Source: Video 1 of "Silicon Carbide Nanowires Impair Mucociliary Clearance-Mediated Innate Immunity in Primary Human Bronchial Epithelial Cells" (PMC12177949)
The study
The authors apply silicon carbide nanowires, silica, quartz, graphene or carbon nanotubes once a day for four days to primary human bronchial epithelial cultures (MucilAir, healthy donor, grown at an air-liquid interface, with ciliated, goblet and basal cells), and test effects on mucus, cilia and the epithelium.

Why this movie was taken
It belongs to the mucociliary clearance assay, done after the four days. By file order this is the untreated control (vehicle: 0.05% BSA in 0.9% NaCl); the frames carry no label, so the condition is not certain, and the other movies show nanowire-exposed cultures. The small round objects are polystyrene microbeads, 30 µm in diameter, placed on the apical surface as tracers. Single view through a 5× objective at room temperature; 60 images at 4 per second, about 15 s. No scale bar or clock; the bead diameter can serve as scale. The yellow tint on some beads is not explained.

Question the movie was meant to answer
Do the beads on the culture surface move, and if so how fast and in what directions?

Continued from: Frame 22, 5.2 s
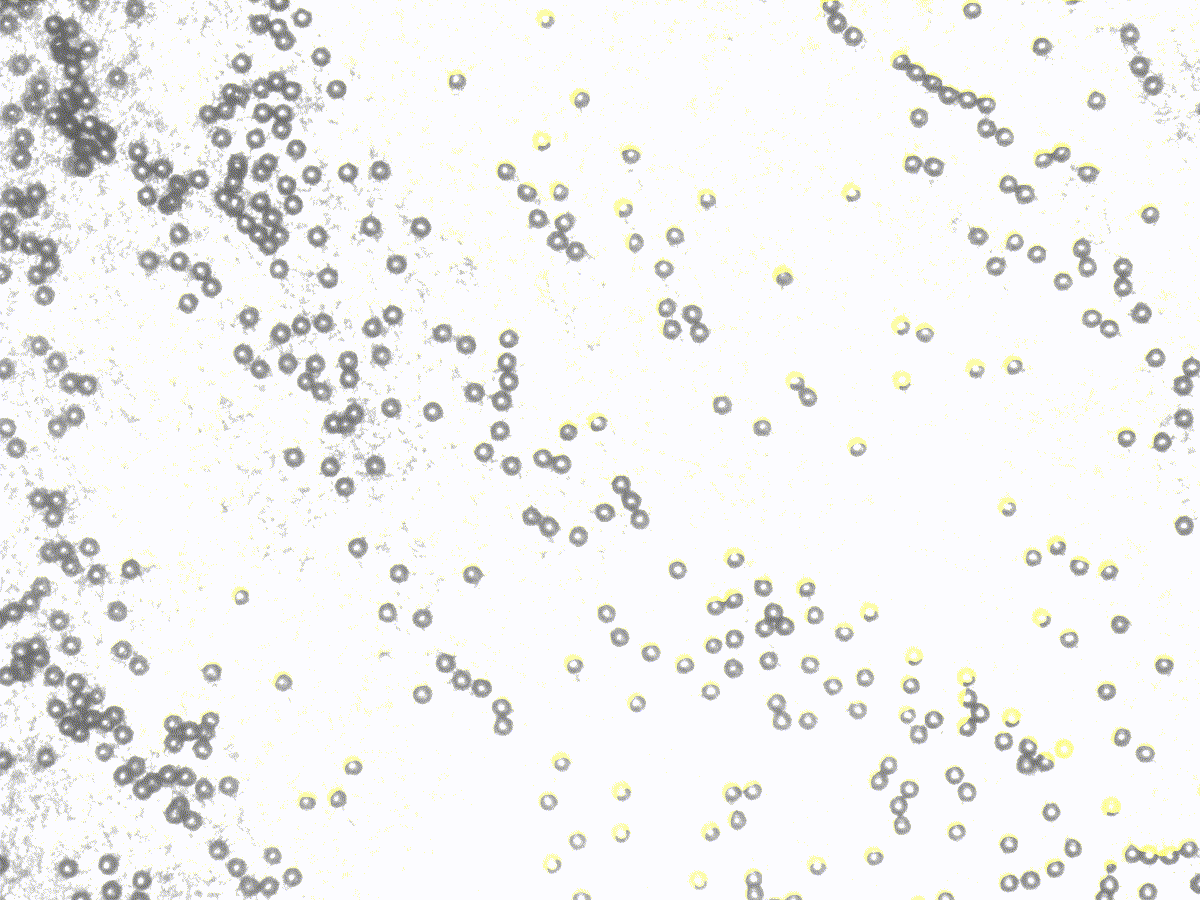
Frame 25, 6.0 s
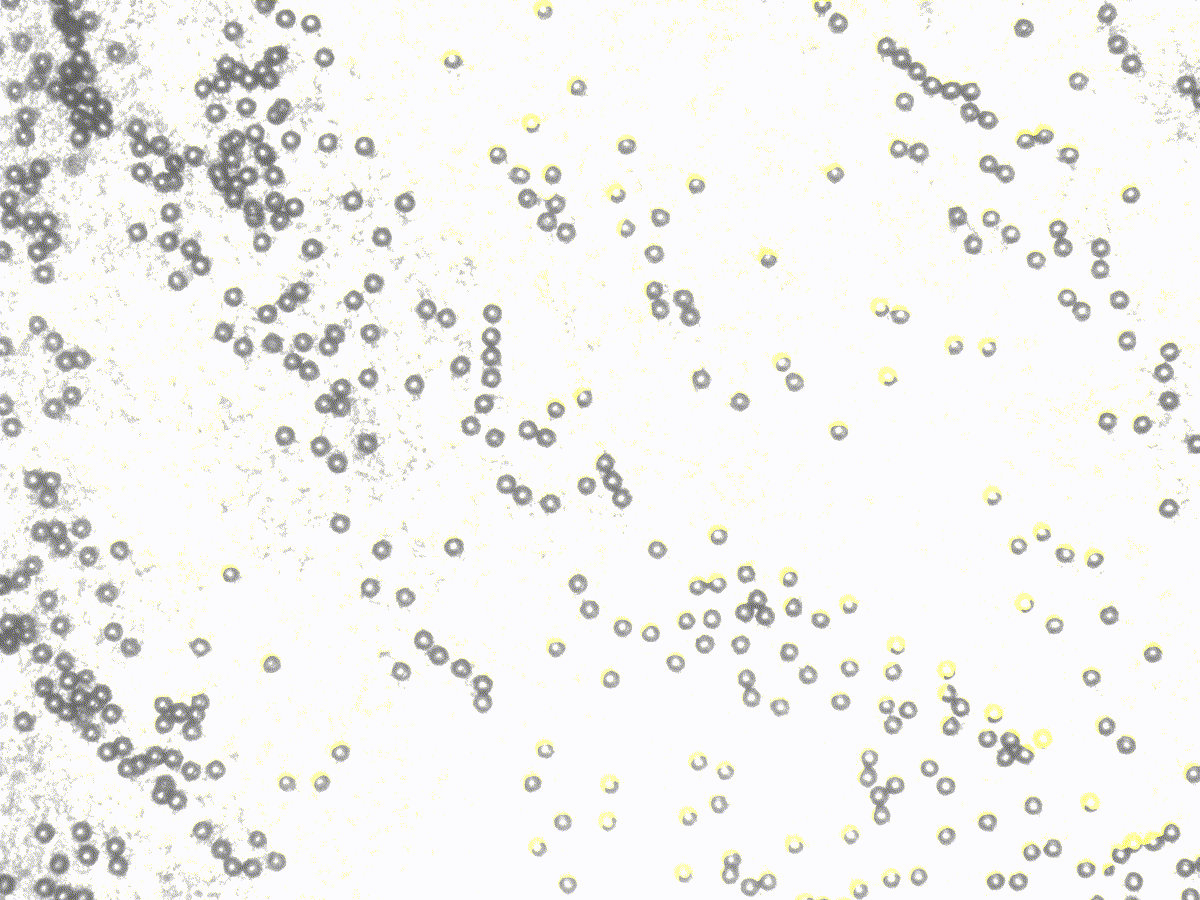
The bead that sat almost still right of centre, below the long chain, has come free. It barely shifted until about 5.2 s, then moved off at roughly 45 µm/s, close to the speed of nearby beads, whose pace hardly changed. Since the surrounding drive did not rise, whatever held the bead probably gave way. A mucin strand stretching or detaching would fit, and so would the bead being pulled off a small sticky or unciliated spot. The arrest was therefore brief and weak, though neither tether nor cilia are resolved.

Elsewhere the cilia sustain transport without a stall. In the upper-left part of the epithelium, beads travelling diagonally at 70-85 µm/s crowd into and partly overlap others moving at 50-60, so the shear zone persists downstream of the curved band. The long chain is still linked at about 40 µm/s, but it bends and two beads that trailed it close in on its rear, so its mucus is starting to deform. The slower right-hand beads make 30-45, suggesting cohesive mucus patches driven at unequal speeds.

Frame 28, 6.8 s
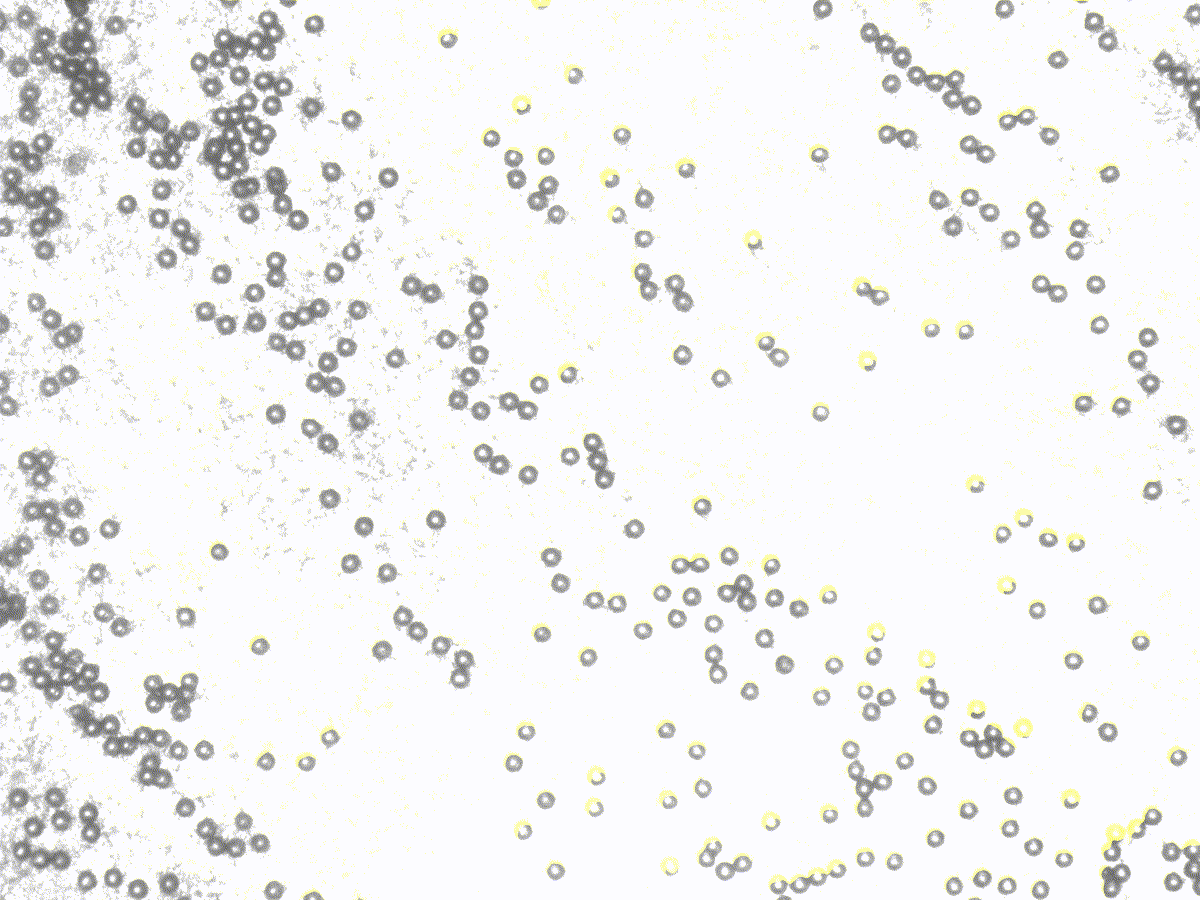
The cilia sustain transport while the mucus load continues to shear in the upper-left region, downstream of the curved band. One bead there advances at about 85 µm/s between neighbours at about 60, sliding out from under one to form a row of three. A nearby pair swings from diagonal to upright as its faster member moves ahead at a similar difference in speed, and farther downstream two separate beads come almost fully into overlap. A speed gradient within layered mucus would turn and stack the beads this way, although the layers themselves are not resolved.

The slow patch near the right margin has nearly faded: most beads there now make 45-60 µm/s, with one still near 35. This weakens my earlier idea of a fixed deficit of ciliated cells; thick or tethered mucus that has since loosened or moved on fits better. The long chain, by contrast, is losing its line: its front half makes about 44 µm/s and its rear about 38, and the rearmost bead is pushed out of the row, so this mucus yields too. The bead freed earlier has not visibly been caught again.

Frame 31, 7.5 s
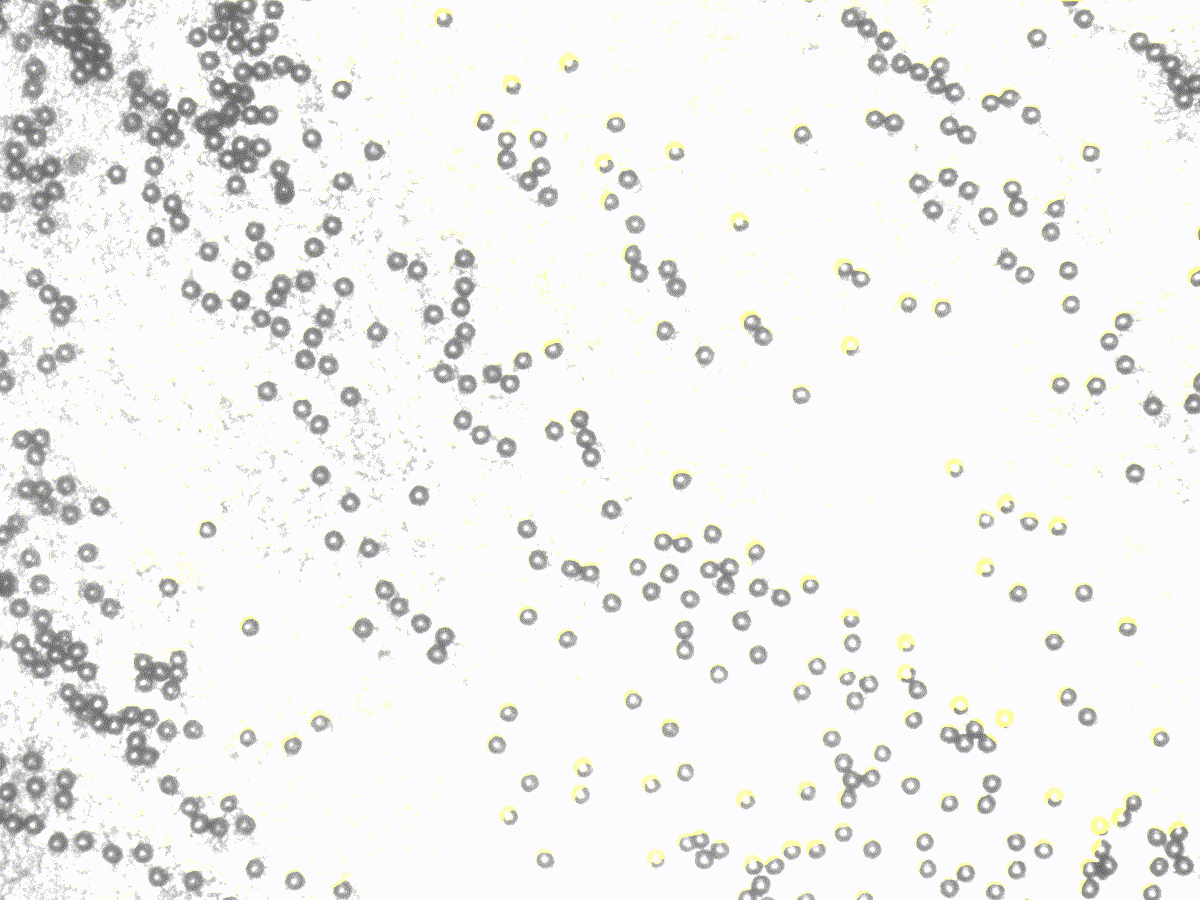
The mucus load in the upper-left region seems to slide as two populations rather than at random. Two beads rising almost straight up at about 30-35 µm/s are passed by two travelling diagonally at about 70: the upper overlapping pair separates, while the lower pair closes to near-complete overlap. Each population keeps its own spacing, which favours two cohesive mucus layers, or interleaved strands, moving over one another. The slower may lie nearer the cells or be partly tethered, but depth is not resolved.

Nearby, the row of three formed earlier breaks up as its middle bead, at about 80 µm/s, overtakes the leading one, which makes 60. A hook-shaped row just beside this shear keeps its form at 60-70, so slip is confined to certain planes.

The cilia sustain transport throughout. The long chain is now parting: its three front beads move at about 50 µm/s and its rear ones at about 41, and a gap opens between the halves. The former slow patch near the right margin runs at 40-60 µm/s, further weakening a fixed ciliary deficit there. A dark patch beneath the passing beads stays put.

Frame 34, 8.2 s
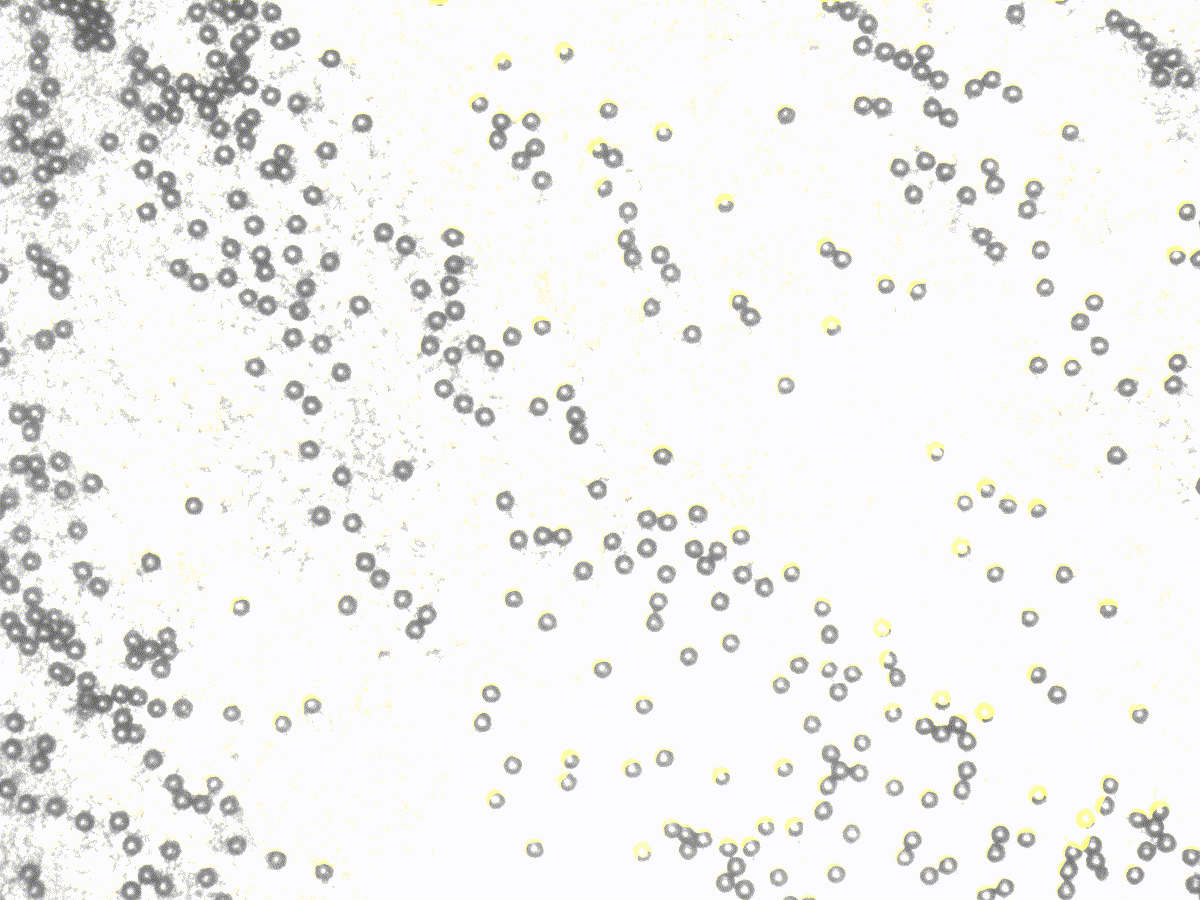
The shear in the upper-left mucus has reached the hook-shaped row, so my view of it as unyielding needs correcting. Its right-hand column now rises at about 50-55 µm/s, while its left arm and base move at 70-80, and the hook deforms. The boundary between faster and slower mucus is therefore not fixed to one line of beads, as expected if the load is several cohesive pieces, probably layered, rather than one sheet.

The two-population sliding continues nearby. The nearly superimposed pair separates, one bead going diagonally at about 60 µm/s and the other almost straight up at 40-45. Another pair turns upright as its faster member swings left at about 80.

In the central stream, a coupled pair at roughly 90-95 µm/s catches a leader making 60-65 and lines up as a row of three. The long chain has come apart: its front beads lead at about 50 µm/s, its rear beads follow at about 41, and some 50 µm now separates the two pieces centre to centre. Even the mucus that looked most cohesive therefore tears when it is carried into a region of unequal speed. The cilia sustain this drive without a stall.

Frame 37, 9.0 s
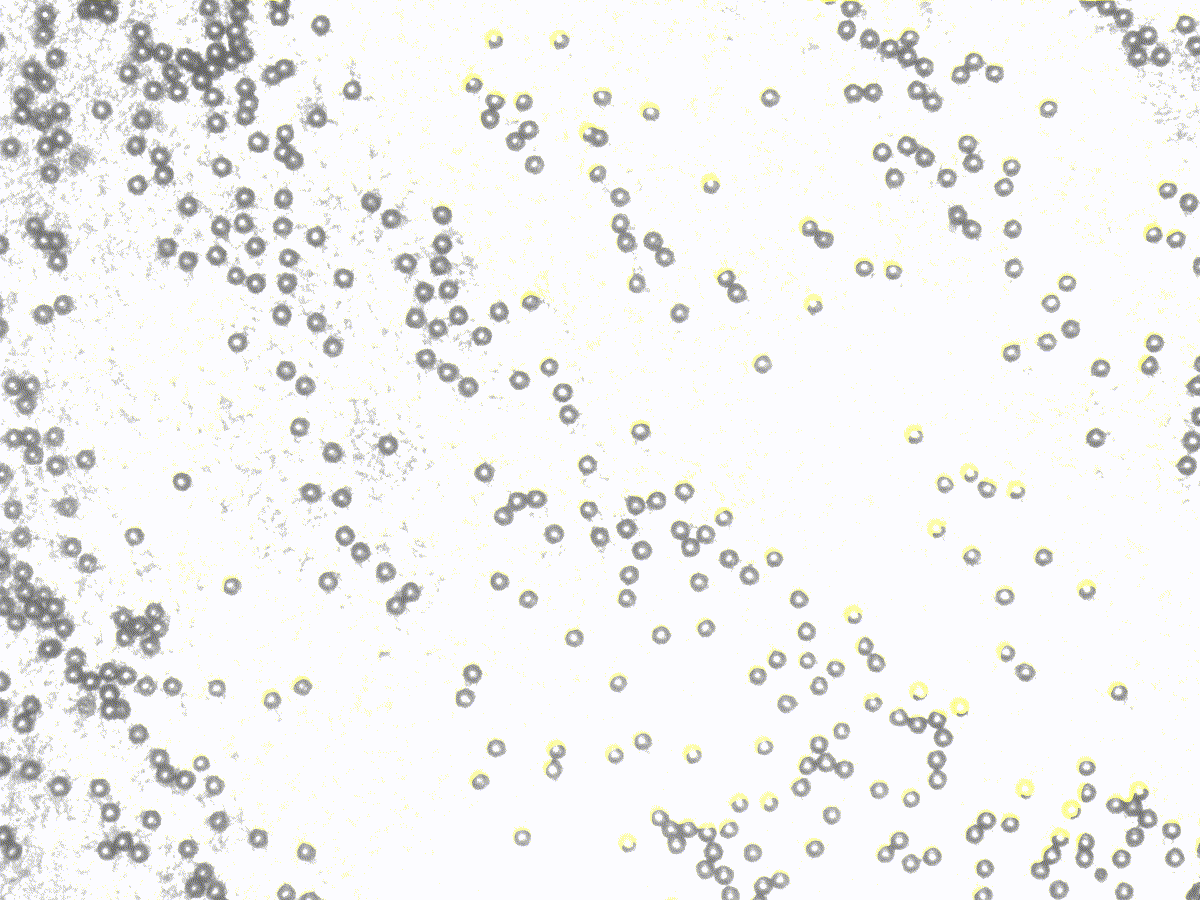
The cilia are still carrying the whole load, and the right-hand side of the epithelium no longer lags. Beads there, once creeping at 20-35 µm/s, now mostly make 55-75, against about 41 for the rear piece of the broken long chain. With speed roughly doubled over a few seconds, a change in mucus resistance seems likelier than a fixed ciliary gap, although different beads have entered the region.

Two-population sliding continues in the upper left. One bead climbs diagonally at about 85 µm/s and overlaps another rising straight up at 40, while a third leaves the same cluster at 65. Just below, unequal leftward motion lines several beads into an upright column. In the central stream, the coupled pair, at roughly 90 µm/s, slides past its 60 µm/s leader, folding their row.

Near the lower edge of the field one bead has all but stopped, moving only about 5 µm/s while beads beside it travel on, so a second place now holds cargo locally. The grainy patch beside the upper-left stream stays put as beads cross, so it probably belongs to the cell surface or anchored material rather than travelling mucus.

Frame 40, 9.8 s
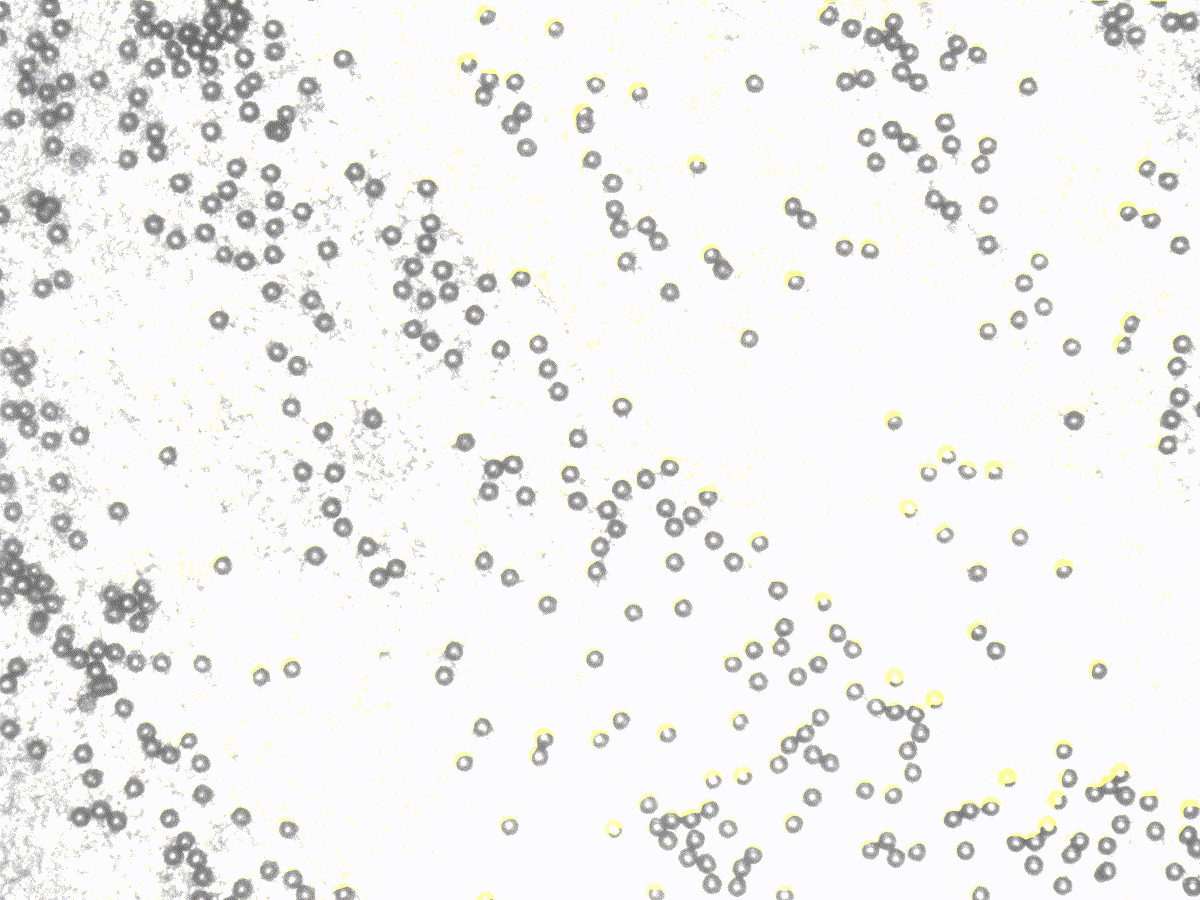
The cilia sustain transport without a general stall, but the fastest surface transport on the right now runs up against slower mucus ahead of it. Most right-hand beads travel diagonally at 55-75 µm/s, while those in the upper middle climb at 25-50 and the rear piece of the broken long chain makes 40-47. The region that crept at 3.0 s now outpaces that piece, so the early slowness probably reflected the mucus passing through rather than missing ciliated cells; faster cilia are possible but unresolved.

In the central stream, two beads keep their spacing at about 90 µm/s, and just beside them one at 80 catches and touches another making 60. Nearby, a triangle of three opens as two fast beads leave the third at about 65. In the upper left, a diagonal bead at about 75 comes to overlap a slower riser. Mucus therefore still slides as separately cohesive pieces.

Some cargo is held locally. Near the lower edge the arrested bead still makes only about 5 µm/s, while another about 70 µm away makes 54. Near the lower-right edge a bead slows from about 55 to 45 µm/s as it comes over the small dark body, so material there drags on the load without stopping it.

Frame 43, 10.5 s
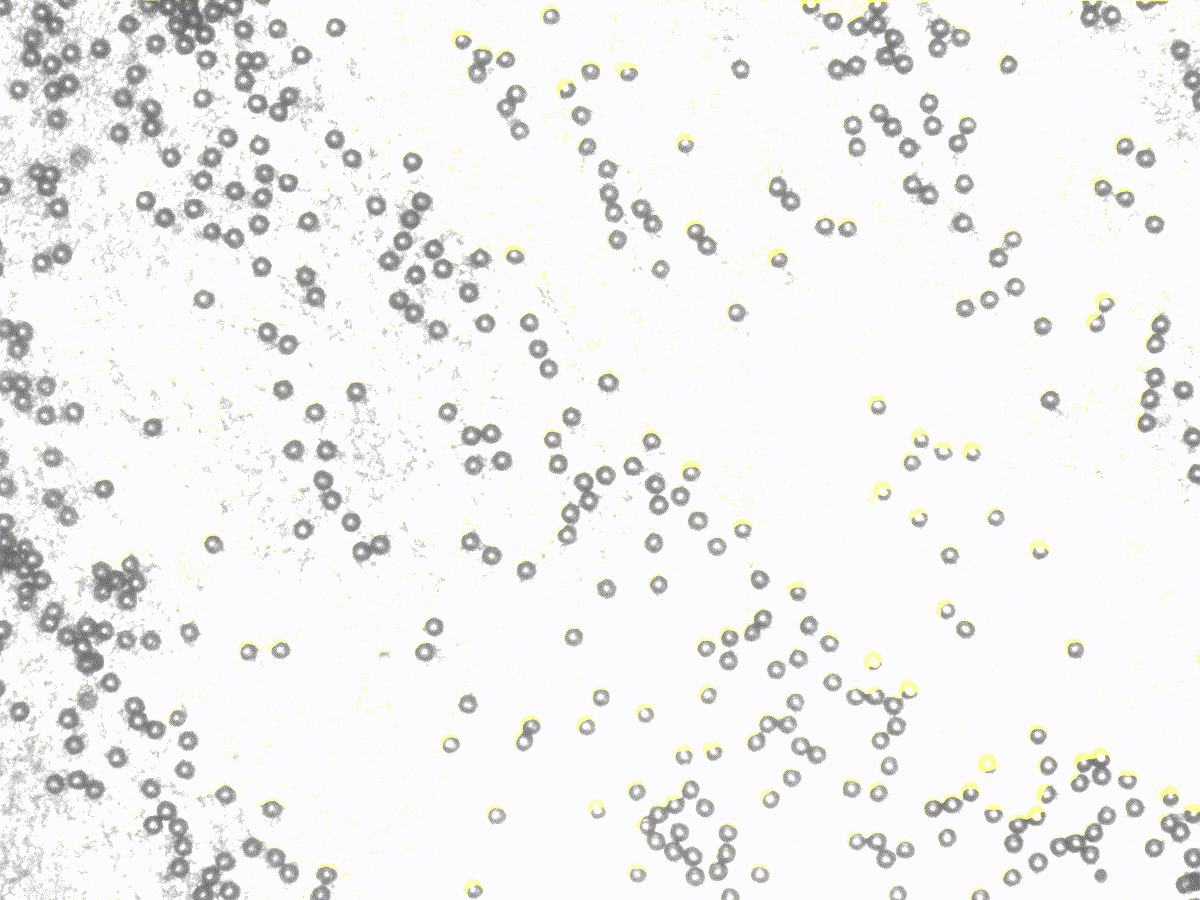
The cilia keep the whole load moving, but transport slows and turns as mucus crosses toward the upper middle. Beads at the right travel diagonally at 60-75 µm/s, those part-way across make 50-67, and the leading ones climb more steeply at only 30-40. Trailing beads there close on the ones ahead, so the deceleration is real. A graded change over some 700 µm suggests a broad bend in ciliary drive or a stiffer patch of mucus ahead, perhaps part of a swirl, though no return flow is visible.

Local slip continues as before. The overlapping pair in the upper left separates, one bead going diagonally at about 75 µm/s and the other rising at 40. In the central stream, beads near 90 µm/s slide past neighbours at 45. Near the lower-right edge, the bead crosses and leaves the small dark body at only 35-45 µm/s, against about 55 on its approach, so the overlying mucus is dragged there but not caught. The bead at the lower edge stays arrested, at about 3 µm/s, so that hold has outlasted the brief arrest seen earlier.

